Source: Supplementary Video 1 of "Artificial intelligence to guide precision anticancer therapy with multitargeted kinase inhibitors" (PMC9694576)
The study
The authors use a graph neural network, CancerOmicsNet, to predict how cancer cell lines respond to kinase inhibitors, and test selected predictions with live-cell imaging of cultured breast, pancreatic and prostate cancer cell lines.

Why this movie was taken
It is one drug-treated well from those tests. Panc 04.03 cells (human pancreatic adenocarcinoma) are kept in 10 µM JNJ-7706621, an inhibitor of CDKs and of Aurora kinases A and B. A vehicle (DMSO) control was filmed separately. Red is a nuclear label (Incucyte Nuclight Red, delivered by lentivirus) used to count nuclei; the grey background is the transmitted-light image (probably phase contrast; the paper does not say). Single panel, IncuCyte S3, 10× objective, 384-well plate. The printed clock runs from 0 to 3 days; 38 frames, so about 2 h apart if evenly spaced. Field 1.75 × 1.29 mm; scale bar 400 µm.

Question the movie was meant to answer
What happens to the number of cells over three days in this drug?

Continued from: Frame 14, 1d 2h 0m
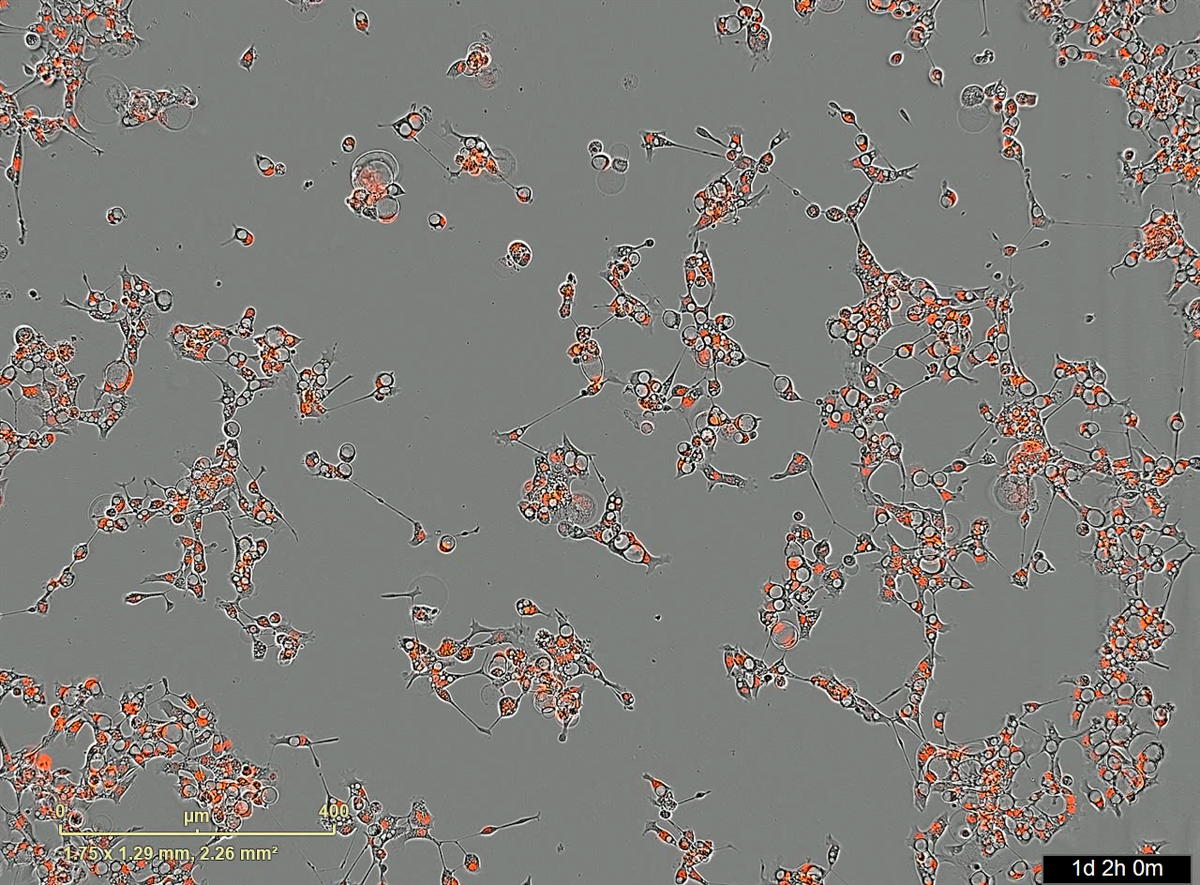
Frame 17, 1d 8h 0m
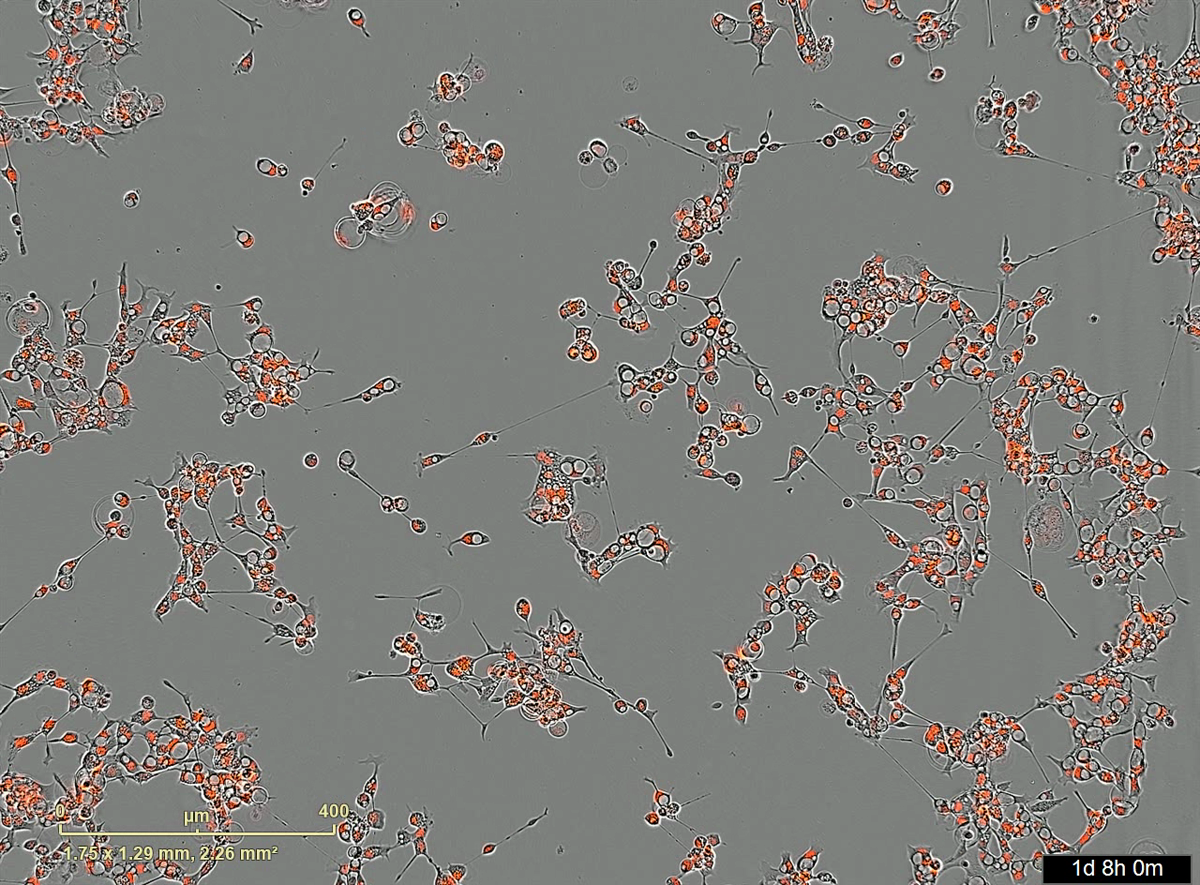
The cells keep trading contacts under tension without a clear rise in nuclear number or any division seen, so at 32 h stalled proliferation remains the best reading. Near the top, the chain above the crowded island lets go of it and links sideways to the neighbouring group. At mid-left, the chain joining two islands parts again and the lower island opens into a ring. In the crowded region, a broad cellular bridge thins to a fine tether as cell bodies gather toward its ends, while a compact column rearranges into an arch within about four hours.

The ballooned cell beside the multinucleate rosette moves away intact while the rosette stays in its strand, so the two were touching, not fusing. The large sphere near the top gives way to several thin-walled blebs around denser labelled cells. This suggests membrane and fluid reorganised around surviving bodies, though overlapping cells could look similar. Vacuoles elsewhere persist, and widespread death is still absent.

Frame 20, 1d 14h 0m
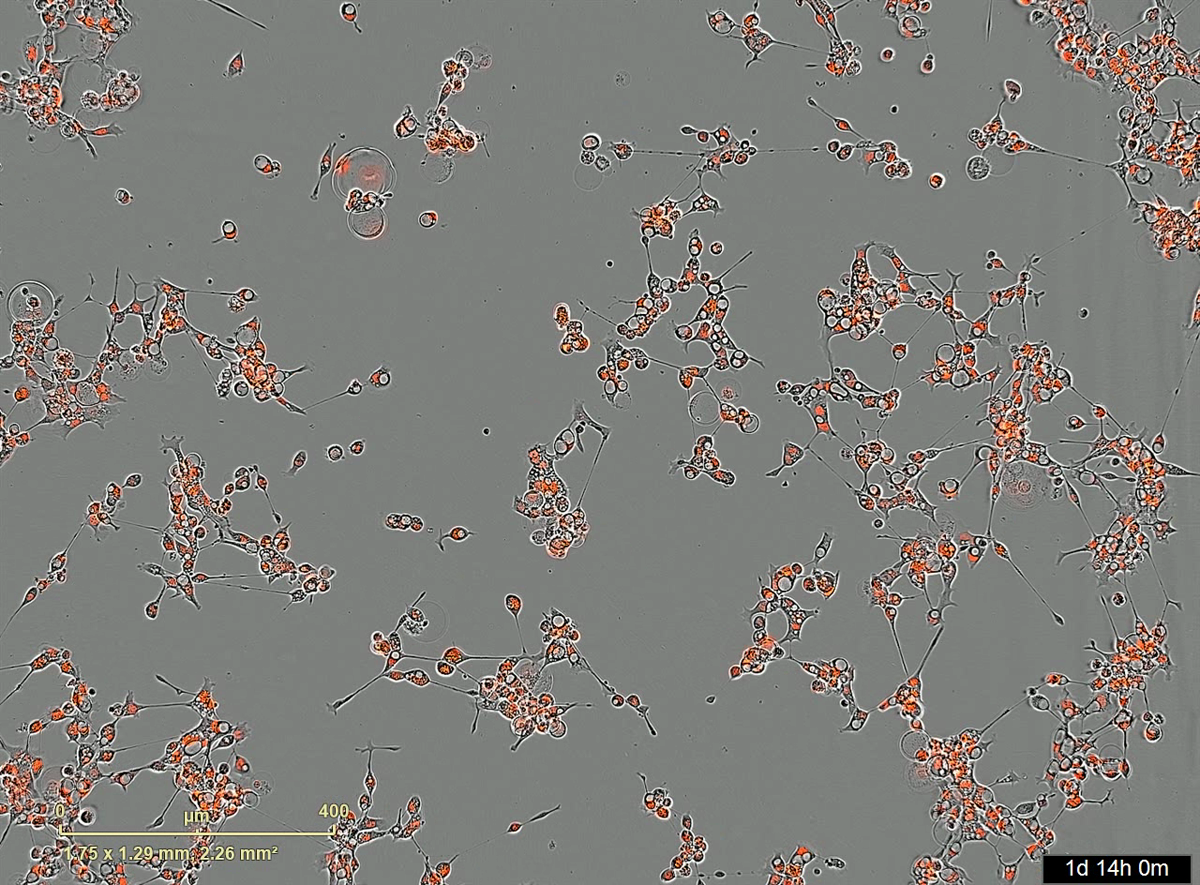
The cells still turn tension into broken contacts and recoil, and no division is seen at 38 h. Distinguishable nuclei have slipped to about nine-tenths of their 26 h number, partly because clumping hides some, so proliferation is stalled and slow loss may be starting. Left of centre, a stretched three-cell chain stays taut for two hours, then pulls into a compact row within the next two. Nearby, the lower arm of an island folds into a cluster over a similar time, and a tether spanning about 200 µm to the central group is lost last. Sudden shortening after a long hold suggests adhesions failing under steady contraction.

Ballooning continues. Near the top, the blebs are replaced by one labelled sphere about 90 µm wide above a smaller one, so the earlier break-up was temporary, probably fluid redistributing within living cells. A pale sphere also appears beside the lower central group. In the crowded region, the speckled ballooned cell shifts against a dense column; its flatter body now seems to hold several nuclei, suggesting multinucleation, though overlap is possible. Abrupt, widespread nuclear loss is absent.

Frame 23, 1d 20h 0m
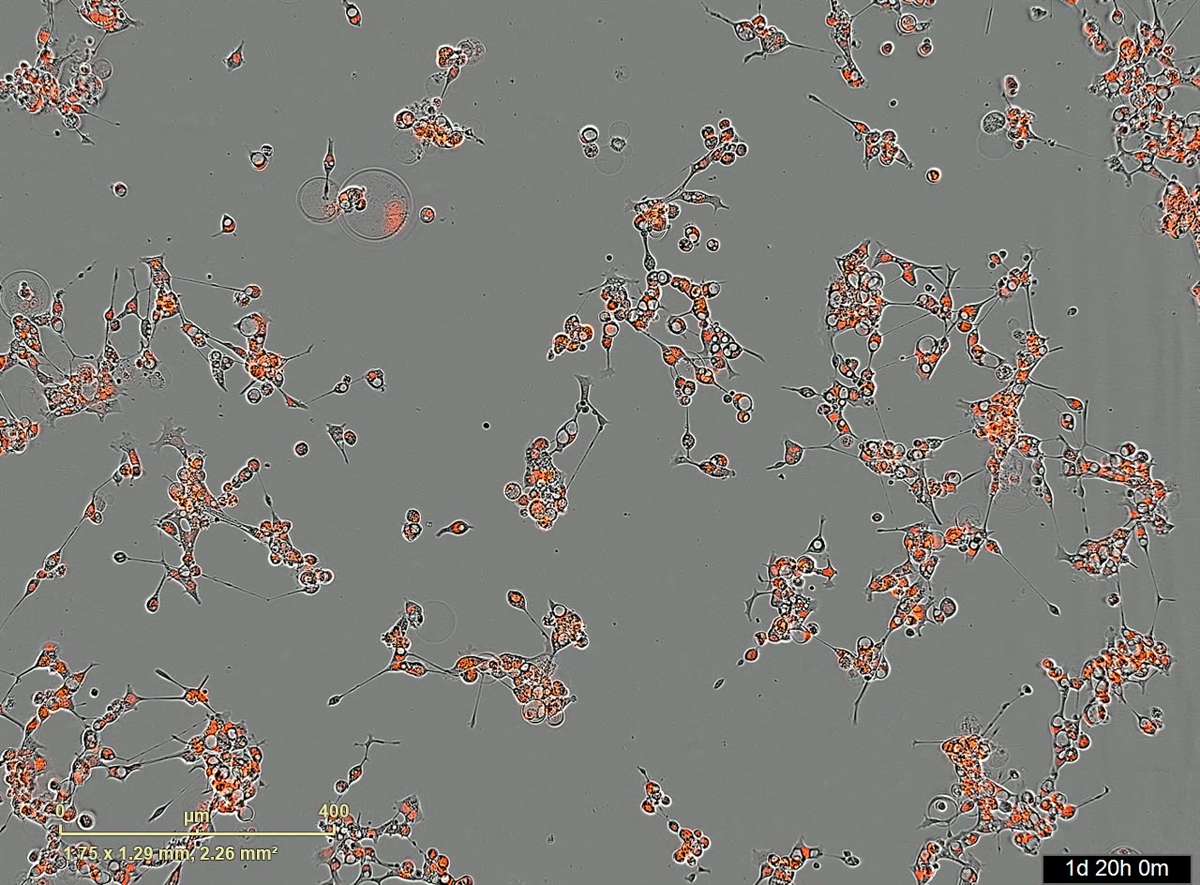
The cells are gathering into denser clumps as contraction keeps overcoming their weaker anchors. In the crowded region, a small cluster held by two long tethers loses its former span, moves upward over about four hours and joins the island above by 44 h, forming a continuous link. The neighbouring ring closes within two hours. The lower central island keeps its long right arm until 42 h, then draws it in by 44 h, again suggesting abrupt adhesion failure after a steady hold.

Near the top, the two thin-walled spheres change places around the same dense cell body, and the larger widens from about 90 to 105 µm with its label gathered to one side. They probably pivot on a small attachment while taking up fluid. A ballooned cell beside the lower-right island instead shrinks into a speckled remnant, a local failure.

No division is seen. Distinguishable nuclei are now about a fifth fewer than at 26 h, and the summed nuclear label is down about an eighth. Clumping hides some nuclei, but the drift is downward, so the culture may be losing a few cells as well as failing to multiply.

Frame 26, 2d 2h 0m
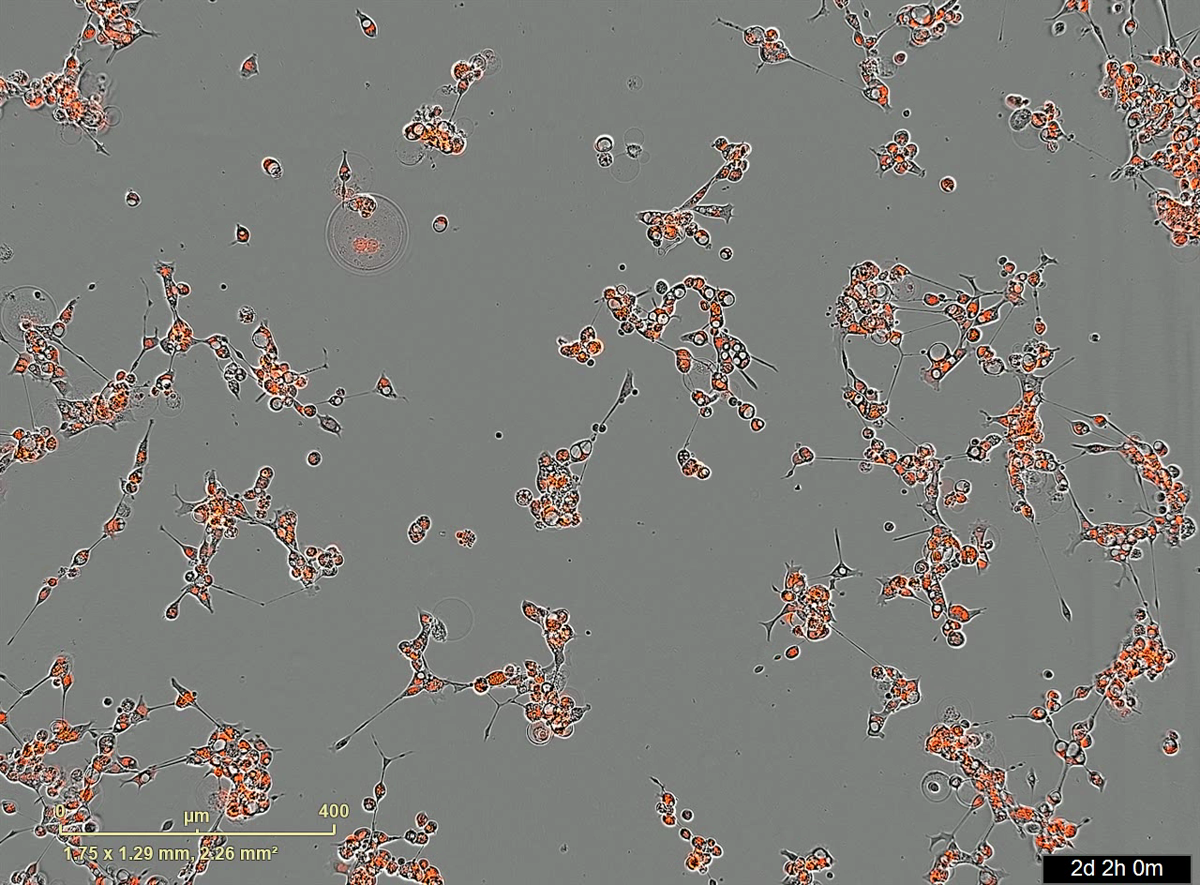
The cells keep pulling their networks apart and rejoining them, and no division is seen. At 50 h distinguishable nuclei remain about a fifth below their 26 h number, a level little changed since 44 h, so stalled proliferation with slight loss is the best reading. In the crowded region, the cluster at the foot of an island loses its rightward link by 46 h, then drifts away on a single tether that reaches about 90 µm and still holds at 50 h. The island it left gains a chain of cells from the group above. In the centre, the link to the upper group holds at 48 h and parts by 50 h, its cell rounding up on top of the arch that the island below has formed.

Ballooning and failure stay local. Near the top, the smaller sphere collapses by 46 h, leaving faint speckled remains, while its larger partner widens to roughly 115 µm and its label shifts toward the middle, becoming grainy. Nuclear damage or defocus could explain that texture. An isolated spindle cell rounds between 48 and 50 h with patchy label. It may be dying, though mitotic rounding cannot be excluded.

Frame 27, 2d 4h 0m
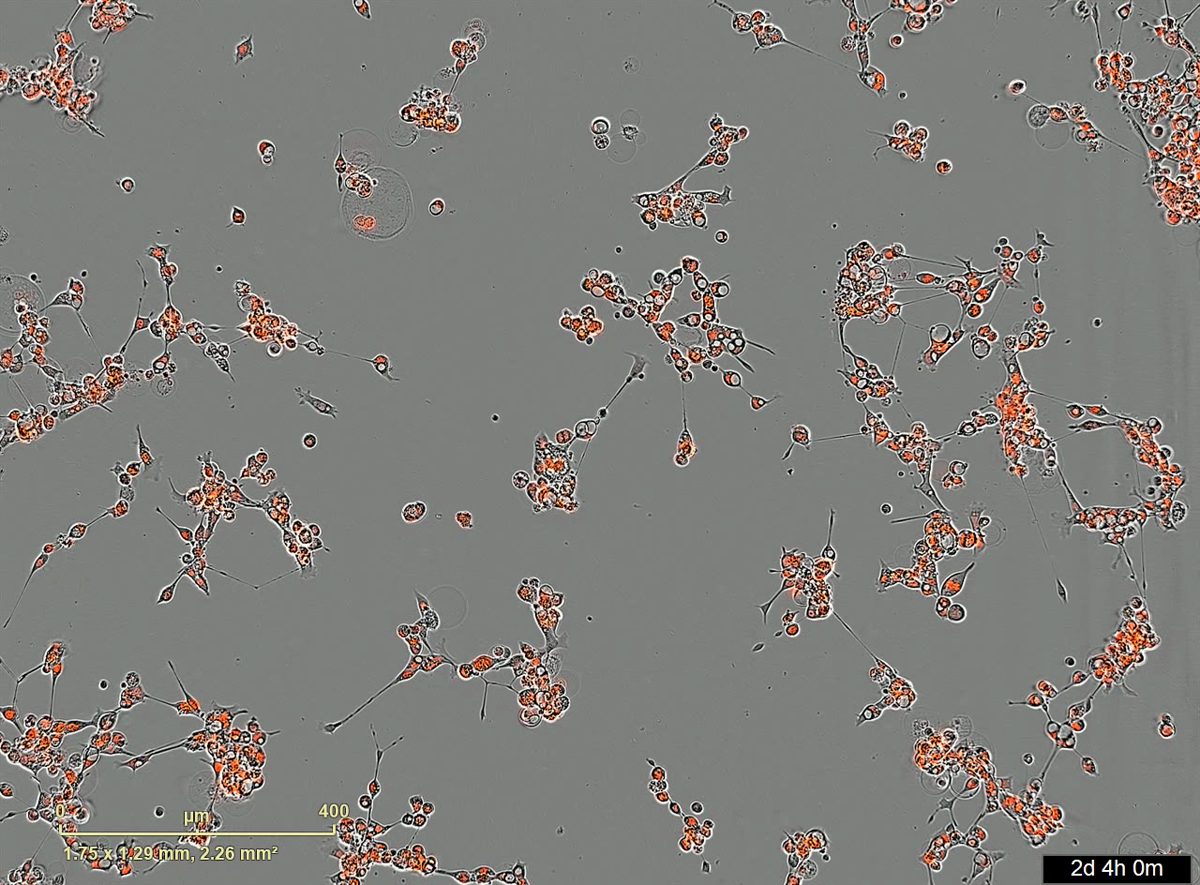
The cells keep pulling under tension while their firmest anchors hold, and at 52 h no division is visible and nuclear number has barely changed since 50 h. Left of the central group, an island recoils up by roughly 50 µm, leaves a spindle cell from its lower chain behind, and keeps a link to a spread cell on its right. In the centre, the arch appears to close toward a ring. A star-shaped cell in the crowded region is drawn against its neighbouring island. Nearby, the cell at the foot of a column retracts about 30 µm, but the spindle cell on its long, thin tether stays put. The drifting cluster's tether also holds.

Near the top, the large sphere narrows to about 105 µm as its label gathers to one side and resolves into compact, rounded nuclei. That weakens the idea that its nuclei were disintegrating; displacement or defocus fits better. An isolated rounded cell with patchy label, probably the one noted at 50 h, has shrunk without producing daughters, favouring dying over mitosis.

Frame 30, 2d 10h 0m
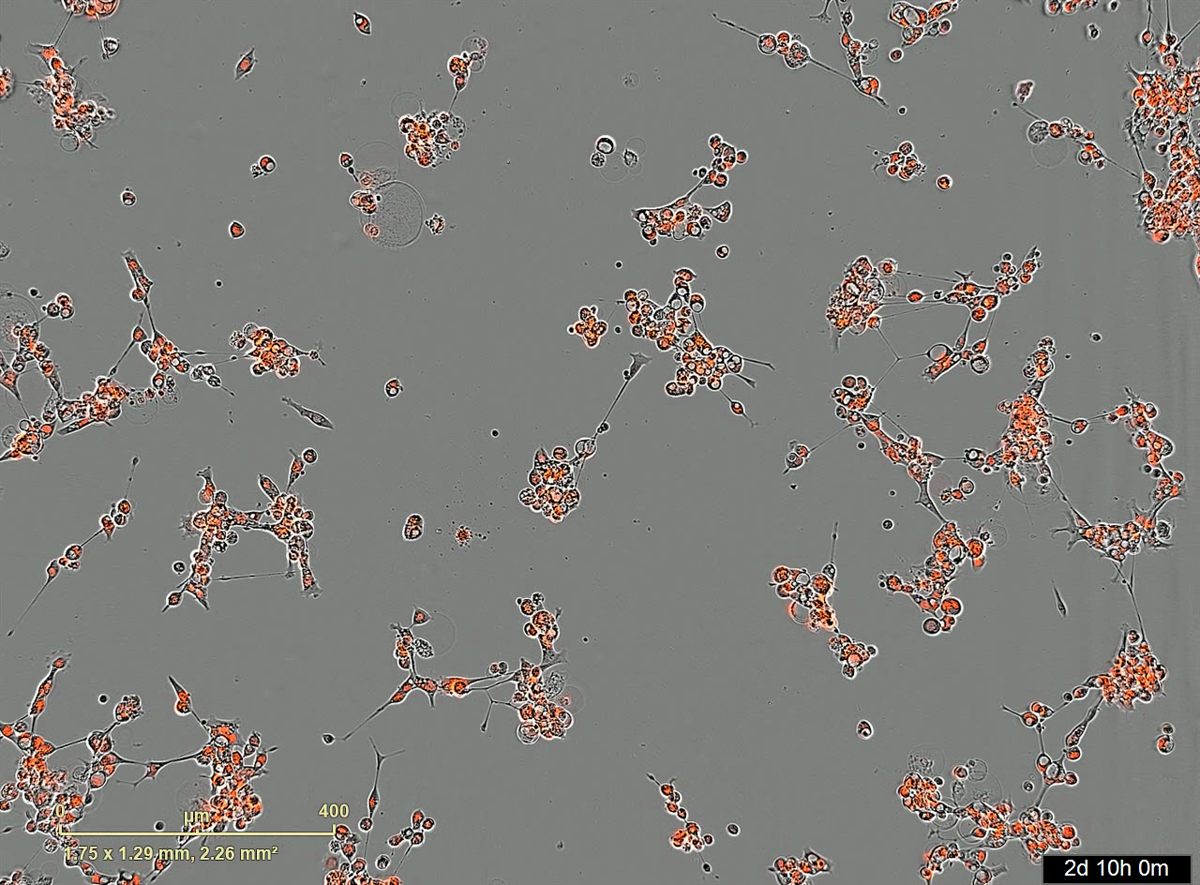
The cells keep contracting into denser aggregates as weaker anchors fail, and at 58 h no division is seen. Summed nuclear label has not fallen since 52 h, but it and the number of distinguishable nuclei stay below their first-day levels. The drifting cluster stays on its tether to 56 h, then recoils about 90 µm and reaches its island by 58 h, leaving one rounded cell behind. This long hold and abrupt shortening again suggest adhesion failure under steady tension. The central near-ring fills into a compact mass, while two arms of the mid-left island become bridged into an H. The spindle cell below the column loses its long tether but stays put, so it probably has firm adhesions of its own.

A broad spindle cell in the crowded region draws in its processes and rounds by 56 h, without dividing by 58 h. That favours lost spreading, though arrested mitosis is possible. Cell death is visible but scattered: one small isolated cell breaks into labelled fragments by 56 h, and a rounded cell beside the large sphere becomes knobbly by 58 h, both resembling apoptosis. Pale, speckled bodies also gather beside the left-margin island.

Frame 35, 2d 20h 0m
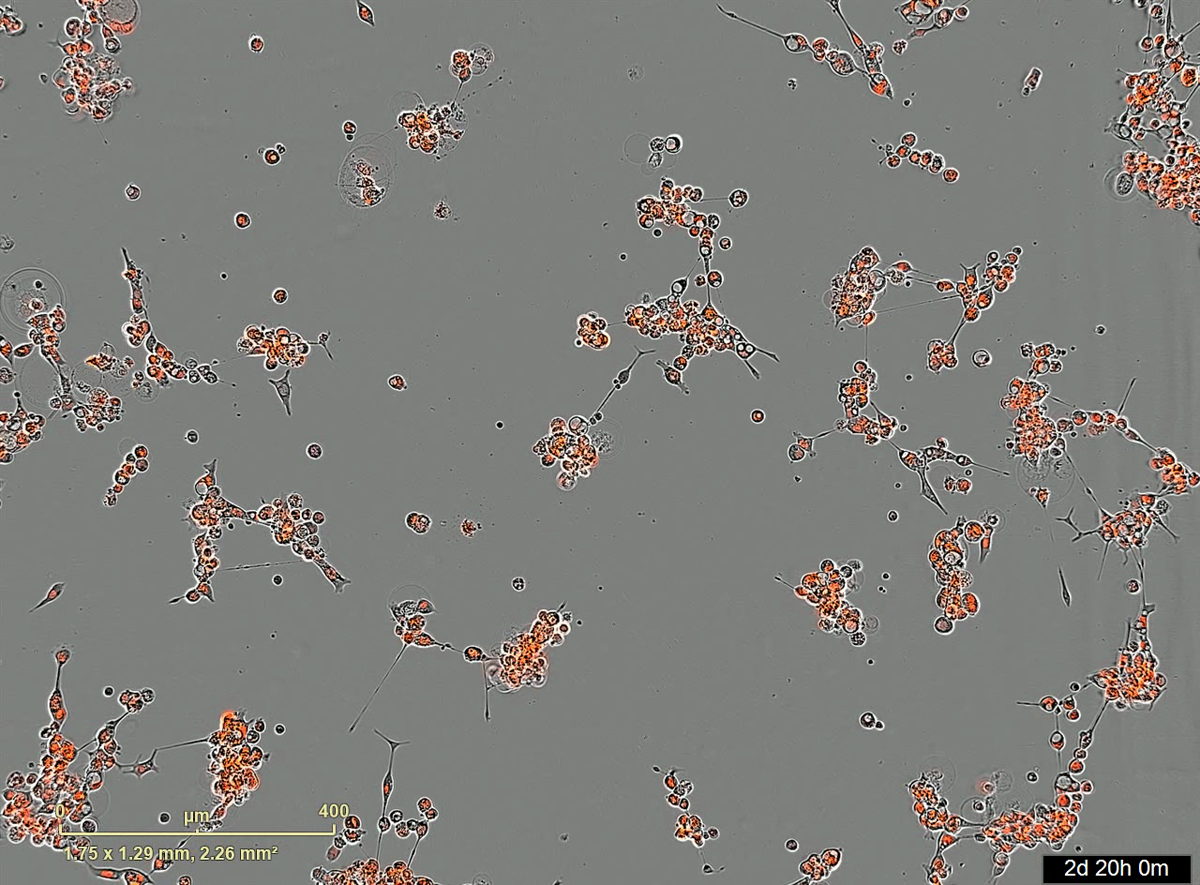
The cells keep concentrating into compact clumps as contraction outlasts their weaker contacts, and no division is visible. Distinguishable nuclei have fallen to under two-thirds of their 26 h number and summed nuclear label by about a fifth; clumping exaggerates the first, but visible deaths suggest some real loss. At the left margin an island held together to about 62 h, then breaks into separate rounded bodies by 68 h, with pale, speckled and weakly labelled remains around it, probably dying cells.

In the crowded region, a foot reaching down toward the lower island comes clear of it between 64 and 68 h; the island has drawn in its left arm and become a column, while star-shaped cells above keep long processes on the substrate. A two-lobed cluster nearby consolidates within two hours. Firm anchors persist: the isolated spindle cell stays put, and the long tether at the far side holds. Contacts also form, as the central island links to the group above by 66 h.

Clear vacuoles are now obvious in far fewer cells, though rounding and piling up could hide them. Ballooning continues below the dense column, where a thin-walled sphere reaches roughly 80 µm. The large sphere near the top has shrunk to about 85-90 µm around grainy, clumped label, making cell failure plausible again, although overlapping nuclei could look similar. Its knobbly neighbour remains as a weakly labelled, speckled body, supporting death.

